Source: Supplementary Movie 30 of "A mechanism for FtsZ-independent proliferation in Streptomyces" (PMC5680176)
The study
The authors compare wild-type Streptomyces venezuelae, a bacterium that grows as branching hyphae from the cell tip, with a mutant lacking the division gene ftsZ. They damage the mycelium mechanically or with the wall-degrading enzyme lysozyme and film the response.

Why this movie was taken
It belongs to the lysozyme pulsing experiments, and the text cites it for the wild type. Wild-type cells, loaded as spores, grow in TSB medium in a CellASIC ONIX microfluidic chamber at about 32 °C. The protocol gives four 20 min pulses, two at 10 and then two at 100 µg/ml lysozyme, with lysozyme-free medium in between. Single greyscale panel, transmitted light (apparently phase contrast), no fluorescent marker. The description of this particular movie was not available: the interval is probably 5 min (methods: 5–15 min), and the pulse times are not marked. No clock or scale bar is visible in the first and last frames. The blocky objects in the background are not identified by the paper.

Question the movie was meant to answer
What happens to the hyphae in this field during and after the lysozyme pulses, and where along them?

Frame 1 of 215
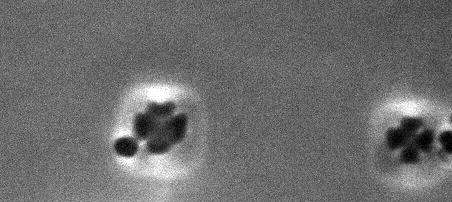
The organism here is Streptomyces venezuelae at or near the spore stage, before any hypha has formed. The best candidates for cells are the smooth, rounded, phase-dark bodies: one beside the left cluster, the other beside the right cluster and cut off by the field edge. Their darkness would fit spores that have hydrated and lost refractility early in germination, but a single frame cannot prove they are alive. The two similar four-lobed clusters are probably chamber structures, since their pattern repeats, though spore clumps are not excluded. No germ tube or filament crosses the open medium.

In Streptomyces generally, a germinating spore extends a germ tube whose tip carries a DivIVA-based complex that directs new peptidoglycan synthesis there. Older side walls elongate little, but new tips arise from them as branches. FtsZ builds the sparse cross-walls that divide wild-type hyphae into multigenomic compartments.

Lysozyme cuts the glycan strands of peptidoglycan, so turgor can burst a weakened wall. The experiment asks where hyphae fail, whether partitions confine the loss to one compartment, and whether surviving compartments resume growth or branch. Nothing here shows lysozyme damage, so this frame is the pre-growth baseline.

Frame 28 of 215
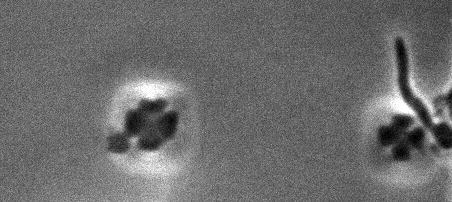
The right-hand spore has germinated and now grows as a polarised hypha, while the left-hand one appears to have died. The right-hand germ tube is clear of its spore by about frame 15, and its tip accelerates, at least doubling its rate between about frames 20 and 28. The older part keeps its width and its bend, as expected if new wall is added mainly at the tip, probably under DivIVA control.

The left spore first swelled and lengthened, reaching about 1.6 times its starting area, then between frames 17 and 18 abruptly turned pale and shrank, staying that way. That fits rupture and loss of dense cytoplasm, with a wall remnant left behind. Wall remodelling during germination may have let turgor burst it; lysozyme cannot be excluded without dosing times, but the germ tube kept growing through the same interval.

The unchanging four-lobed clusters strengthen their reading as chamber structures. No cross-wall or branch is resolved yet.

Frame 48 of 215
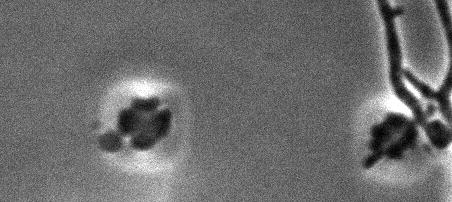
The germling is becoming a branching mycelium, adding new growth sites behind its original tip. That tip leaves the field between frames 31 and 35, and a second hypha comes into view beside it. From the right-hand tangle, a short stub that had barely changed starts extending around frame 38 and meets the main hypha by 45. By 48 its contact lies farther up the side wall, so the tip has probably been deflected along it; nothing shows fusion. By 48 the main hypha also carries a fresh lateral bud, probably a new DivIVA focus redirecting wall synthesis to a previously quiet side wall.

The right cluster fills in by 45 and projects a rod by 48, while the left one holds its form, so this is not defocus. Most likely a hypha is growing under or through a chamber structure, though spores within the cluster would weaken that earlier reading.

No hypha pales or collapses, so no lysozyme damage is evident yet.

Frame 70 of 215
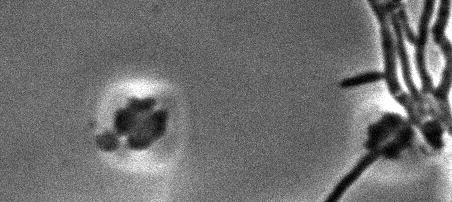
The mycelium is still expanding by tip growth and branching, but its oldest part, next to the spore, now shows possible first damage. The rod at the right cluster extends rapidly and leaves the field by about frame 53. It lines up with a pale streak across the cluster, which supports a hypha passing under or through a chamber structure.

More hyphae crowd alongside the main one. On its outer side, at the bend, a new branch is a slight bump by about frame 60 and a long, dark rod by 70. It extends at roughly half the rod's early speed, perhaps because its tip-growth machinery is still being assembled.

The main hypha's base greys gradually from about frame 54, as neighbouring hyphae pack against and across it, so crowding could explain that much. A sharper change comes between frames 69 and 70: a narrow gap starts to open across the main hypha just below the bend, and the spore body suddenly becomes smaller and denser. A basal compartment losing turgor and pulling away from a cross-wall would explain both. The dark, growing branch beyond this patch shows that any loss is local.

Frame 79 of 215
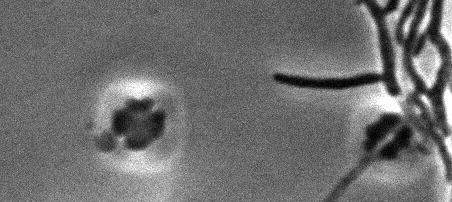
The basal damage now becomes lysis, and it stops at discrete boundaries, as expected if cross-walls isolate compartments. Between frames 70 and 74 the spore body contracts to a small, very dark mass with a bright, rounded pocket beside it, then pales to a ghost by 75. Loss of turgor followed by loss of contents would give this order. The hypha just inside the main one fades from about frame 74, leaving only a faint trace by 79.

The rod through the right cluster starts to pale between frames 74 and 75 and keeps fading through 79, which suggests contents draining along it. Supplementary Movie 14 shows the same rod beyond this field, and there its tip bursts and expels material at the time the fading starts.

The gap below the bend widens, and the main hypha stays dark down to a blunt, rounded end, which favours lysis over defocus; probably a septum there now holds turgor. Just above it, the side branch lengthens roughly 2.5-fold at a fairly steady pace. A thin, dark hypha also extends past the spore remnant.

In S. venezuelae lacking cross-walls, lysis is frequent (PMC8748795), so partitions probably matter here. Losses this close together suggest a lysozyme effect, although dosing is unmarked.

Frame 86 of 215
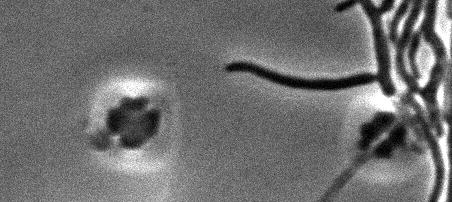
The surviving compartments keep growing while the lysed ones stay dead, and no further hypha visibly collapses. The spore ghost and the rod through the right cluster remain pale, as expected if their contents were lost for good.

The side branch lengthens by roughly 40%, at about its earlier pace, so the nearby lysis has not noticeably starved or stalled its tip. Its older part keeps its shape while the newest portion curves, consistent with wall being added at a tip that is changing direction. The parent's blunt end stays dark but does not extend, which supports a sealing septum and shows no new growth zone there yet.

Other tips advance too: the thin hypha beyond the spore remnant leaves the field by frame 83, a lateral branch already present higher on the main hypha's outer side extends further, and a short tip inside the tangle grows along its neighbour. This fits a lysozyme-free interval or a tolerable dose; the movie cannot distinguish them.

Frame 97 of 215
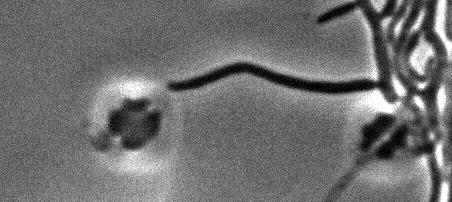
The crowded hyphae are now changing, more probably by swelling than by lysis, while exposed tips keep growing. From about frame 91 the gaps among the inner hyphae and the main hypha close, and the dark rods become broader and greyer without collapsing. Packed or widened hyphae look paler in phase contrast, so greyness alone does not show loss of cytoplasm. In Supplementary Movie 14, which films neighbouring hyphae of the same recording, exposed hyphae also widen at this time while staying intact. Turgor stretching a weakened wall would explain this, with lysozyme the likely weakener.

The thin hypha past the spore remnant looks paler in its upper part but dark below; overlap with the greying mass or loss limited by a cross-wall would both fit. By frame 95 the main hypha's stump is also greyer.

The side branch from that stump stays dark and lengthens by about 40%, its bend fixed behind the moving tip as tip growth predicts.

The upper lateral branch advances slowly, then faster after 95. By 97 a curved tip enters the loop, and a dark stub appears by the surviving lower segment, possibly regrowth near its sealed end.

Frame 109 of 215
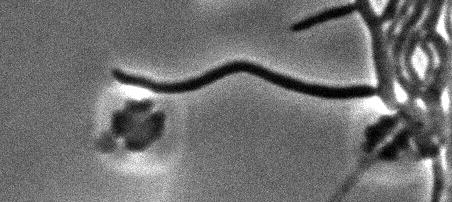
The living branches keep growing by tip extension while their parent broadens, greys and is carried outward, so this interval looks like a wall yielding to turgor more than a new wave of lysis. The parent keeps a firm outline as it greys, which argues against emptying: a lysed hypha, such as the rod at the right cluster, thins to a faint trace.

The long side branch lengthens by about a quarter at a fairly steady pace, and its tip curves past the left chamber structure without stopping. Its dark body ends sharply at its base against the greyer parent. That contrast suggests the two are separate compartments with different cytoplasmic density, so a cross-wall probably lies at or near the junction, although the septum itself is not resolved. The upper lateral branch also advances, at about half the long branch's rate.

Between frames 97 and 101 the curved tip grows quickly along the inside of the loop, lining its wall by 103. This hypha is itself grey yet growing, again showing that greyness does not mean death. Grey material fills the gap below the stump; swelling, regrowth or a displaced remnant would all fit.

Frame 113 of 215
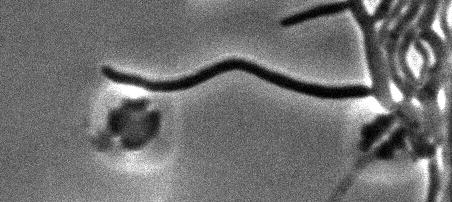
Both exposed branches are still elongating, but more slowly, and neither lyses. After allowing for a sideways shift of the whole field, the long branch gains about 2% of its length in four frames, roughly a quarter of its recent rate per frame. Part of its tip's advance is not growth: the parent's outer edge pushes out by about a third of a hyphal width, moving the whole branch slightly with it. The upper lateral branch also slows, though less.

Both branches stay dark, so they have probably kept their cytoplasm and turgor while adding less wall at their tips. A shared slowdown would fit lysozyme stress, a medium change or limited supply from the swelling mycelium, but the interval is short and dosing is unmarked.

The parent widens and stays grey right up to the dark base of the long branch, so the difference in density across the junction persists, as expected if a cross-wall separates them. Inside the tangle, the gaps beside the parent narrow and the hyphae pack more closely, again fitting swelling, and no compartment collapses.

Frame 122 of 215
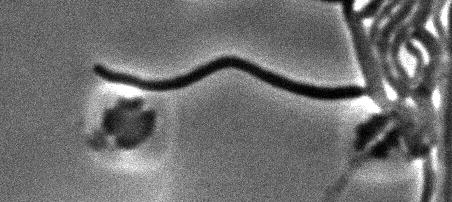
The long branch has almost stopped growing, yet it appears intact. Allowing for the field's sideways shift, it gains only about 1–1.5% over nine frames, so the slowdown noted at frame 113 has become near-arrest. It stays evenly dark right to its base beside the grey parent, so it has probably kept its cytoplasm, with tip wall synthesis stalled. Lysozyme stress, a medium change or damage reaching the tip machinery could do this; the movie cannot separate them.

The parent keeps widening and moving outward, and the branch's base is pushed along with it, as if the crowded hyphae behind are under pressure. Between frames 116 and 117 the upper lateral branch abruptly swings about its base, carrying its tip out of view, while the parent beside it straightens. The part still visible remains dark, so this is displacement, not lysis. A one-frame jump is too fast for growth; release of stress stored in the swelling, crowded tangle is the simplest cause, though a flow change is possible.

Inside the loop, the curved hypha separates slightly more from its neighbour, but no compartment clearly collapses.

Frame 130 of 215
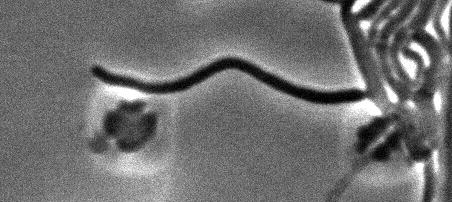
The surviving compartments are in a slow-growth state, not dying. The long branch stays dark right to its base beside the grey parent, so it has probably kept its turgor, and the inferred cross-wall there still seems to hold. Measured against the left chamber structure, its tip gains only about 1% of the branch's length, close to frame-to-frame jitter, so growth is barely above arrest and no restart can be dated here.

The parent goes on widening slowly and keeps a firm edge. A hypha that had lost its turgor should not keep expanding, so it is probably alive, or at least still sealed, behind a stretched wall.

Inside the loop, the curved hypha bows further into the open space, narrowing the gap on one side. A hypha elongating or swelling while trapped between neighbours would buckle this way, though pushing neighbours could also bend it.

The lysed rod leaving the right cluster and the left spore ghost grow no darker. No new compartment collapses, and no fresh branch emerges.

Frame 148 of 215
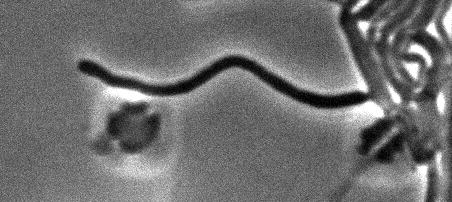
The long branch has recovered from its stall and is extending again from its existing tip. Measured against the left chamber structure, the tip creeps until about frame 136, then advances with increasing speed, adding roughly 6–7% to the branch's length by frame 148. The mean pace is still only about a quarter of that before the slowdown. Most new wall therefore appears at the original pole, perhaps as its DivIVA-based machinery recovers. The tip now looks blunter and slightly wider than the segment behind it, as if its shape is being re-established.

The older part is not quite static: its middle bend deepens by about a third of a hyphal width while the branch base stays put. Slight stretching or growth of the side wall behind the tip would do this.

The branch's dark base still ends abruptly against the grey, still-widening parent, consistent with separate compartments. Inside the loop, the curved hypha shifts only slightly, and no lysed remnant regains density. A lysozyme-free recovery period fits, as would acclimation to continuing lysozyme; neither is marked.

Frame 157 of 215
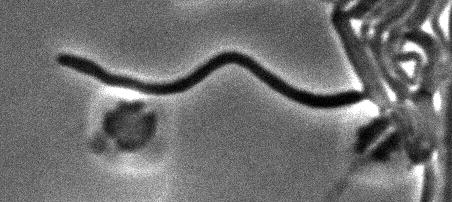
The surviving long branch has moved from hesitant restart to sustained tip growth. Measured against the left chamber structure, its tip advances fairly evenly and adds about 6% to the branch's length in nine frames, roughly twice the mean rate of the previous interval but still less than half the rate before the stall. The older part changes little beyond a slight further deepening of its middle bend, so wall synthesis still appears concentrated at the original pole.

The widened zone noted at frame 148 now lies behind a narrower tip. This suggests the apex broadened during the restart and then recovered its normal shape, leaving the altered wall as a record of the interruption; lysozyme stress is a plausible cause.

The upper part of the grey parent moves slightly outward, beyond the whole-field drift, probably through its own swelling together with pressure from the hyphae packed behind it. The branch's dark base still ends sharply against it, so the inferred cross-wall is apparently holding. Inside the tangle, no hypha clearly regrows or collapses.

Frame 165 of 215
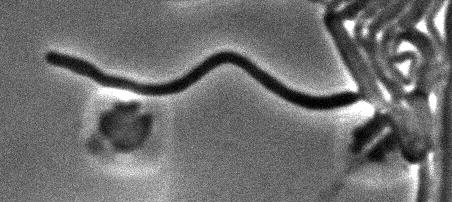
The sealed long branch is still growing from its old tip, but more slowly. After allowing for the field's sideways drift, it gains about 2–3% of its length in eight frames, around half its recent rate, so recovery is not a steady acceleration. The tip advances in small steps without a clear pause. The wider zone left by the restart stays in place behind it, as expected if most new wall goes in at the apex. The branch remains dark to its base, with the parent still grey beyond.

The parent has by now become roughly twice as wide as it was when dark, with its outer edge bulging outward while its junction with the branch stays put. It has kept a firm outline throughout, so this is swelling of a hypha that still holds pressure, probably because its wall has been weakened.

Below the stump, the broad grey body gains a firmer outline and a darker rounded end where the spore ghost lay. This could likewise be a living hypha swelling or regrowing over the remnant; displacement or overlap is also possible. No compartment clearly lyses.

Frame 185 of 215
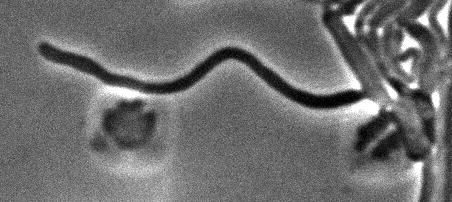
A compartment at the damaged base abruptly loses volume, while the long branch still grows, now very slowly. Measured against the left chamber structure, its tip adds only about 3–4% of the branch's length in 20 frames, roughly 60% of the previous rate. The branch's dark base stays sharp and fixed, so the inferred cross-wall still seems to hold, while its middle bend deepens slightly. Its newest segment looks slightly greyer than the older part, perhaps from thinner cytoplasm or a focus difference.

Below the stump, the broad grey body barely changes until frame 182, but by 183 it is markedly narrower, with dark material beside it and in the gap above. Loss of turgor could have shrunk it and exposed or condensed its neighbours; an abrupt shift of overlapping hyphae would also fit. It is too fast for ordinary tip growth, which favours swelling over regrowth as the origin of that body.

The lysed rod from the right cluster, long faint, is patchy by frame 178 and nearly gone by 185, perhaps as its remaining wall breaks down or moves out of focus.

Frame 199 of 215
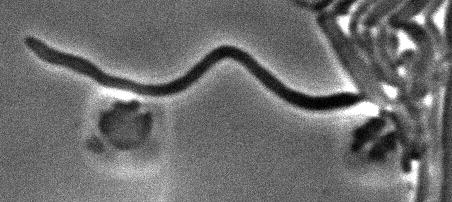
Loss and possible regrowth now occur side by side at the damaged base. The dark hyphal segments between the parent and the tangle become patchy from about frame 190, then turn grey between 192 and 194, while the broad body below the stump narrows sharply. Together these changes suggest compartments losing cytoplasm and turgor, though hyphae sliding or tilting within the pile could contribute. A lysozyme pulse cannot be inferred without timing.

A small dark projection appears at this body's lower end by about frame 190, then lengthens into a narrow stub past the old rounded end. Because it extends gradually, unlike the one-frame change at 182–183, tip growth from a surviving compartment is plausible, although an exposed hypha could also look like this.

The long branch adds about 4% to its length in 14 frames, somewhat faster than before, and its apex becomes narrower and more tapered. Its newest segment is paler than the base, perhaps partly because it is thinner. Its dark base still ends sharply against the swollen grey parent, so the inferred cross-wall probably still isolates it from the collapse nearby.

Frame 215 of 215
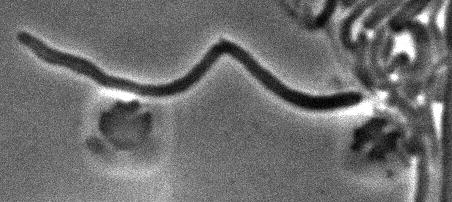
The swollen parent hypha finally bursts, while the branch it bore survives. Between frames 205 and 206 the parent drops from a broad, firm-edged grey body to a faint trace, and the hyphae packed behind it spring into new positions, widening the gaps in the tangle. Such an abrupt loss with recoil suggests the parent had held turgor until now, and that its long grey phase was a stretched, living or at least sealed state, not slow death.

The branch's dark base now stands free as a smooth, rounded end, the best evidence yet for a cross-wall there bearing turgor alone. The possible regrowth stub at the damaged base disappears in the same interval, so it either lysed or was displaced.

The branch tip still advances about 2–3% of the branch's length. Its middle bend sharpened further before the burst and did not relax when the parent vanished, so the bend is probably fixed in the side wall, not held by the parent's push.

Across the movie, failure is worst in the older basal hyphae, whereas isolated compartments persist and extend from existing tips. Without marked dosing, lysozyme remains the likely cause, not a demonstrated one.

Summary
*Streptomyces* hyphae elongate by adding wall at their tips, make new tips by branching, and in the wild type are divided by cross-walls. Here one spore germinates by frame 15, while the other swells and then pales in one step (frames 17–18). The germling becomes a branching tangle by frame 70. Its spore body then contracts and pales (frames 70–75), and the rod through the right cluster fades from frame 75 onward (about 6 h at 5 min per frame).

A long side branch, visible from about frame 60, keeps growing through these losses, nearly stops between about frames 113 and 133, then resumes from its old tip at a slower pace. From about frame 91 the crowded hyphae swell and grey; the parent of the branch roughly doubles in width, then bursts between frames 205 and 206 (about 17 h). The branch remains dark with a rounded, free base, as expected if a cross-wall holds its turgor. Collapsed hyphae never visibly refill.

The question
The movie answers this partly. Hyphae fail in two ways. Some pale without visible swelling, mainly in the older basal region and the rod (frames 70–79). Others first swell and grey for many frames and then fail in one interval: the parent (205–206), and probably the body below the stump (182–183). Loss often stops at sharp boundaries, best shown by the free branch base after frame 206. Survivors mostly extend from existing tips. Regrowth beside dead segments is not established, because the candidate stub vanished at frame 206.

Dosing is uncertain. Supplementary Movie 14 shows the same structure, spore ghost and branch tip, about 31 frames earlier in its own count; its legend gives a 5 min interval but lysozyme present continuously, up to 1000 µg/ml. That conflicts with the pulse protocol supplied for this movie, so neither lysis nor the stall can be assigned to a pulse.

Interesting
1. The long branch restarted from its own pole and left a wider zone behind the new tip (frames 148–165). Its polarity machinery may have persisted through the stall while wall placement briefly spread. I am fairly sure of the restart, less of the cause. Fluorescent DivIVA and D-amino acid wall labels, with logged dosing, would test it.

2. Swelling hyphae go grey long before they die. The parent widened for roughly 100 frames with a firm edge, then burst with recoil of its neighbours; in Movie 14 an exposed hypha widens and greys, then lyses abruptly up to a sharp boundary. Side walls may stretch under turgor while cytoplasm dilutes. I am confident of the swelling, less of the dilution, since wide cells also look paler in phase contrast. Cytoplasmic GFP with propidium iodide would show when the membrane fails.

3. The older part of the long branch did not stay fixed: its middle bend deepened by more than one hyphal width between frames 113 and 215 and did not relax when the parent burst. Its side wall has probably lengthened slightly, by weakening or slow insertion of wall. My confidence is moderate, because sliding at the base is hard to exclude. Wall pulse-labelling would separate stretching from new synthesis.

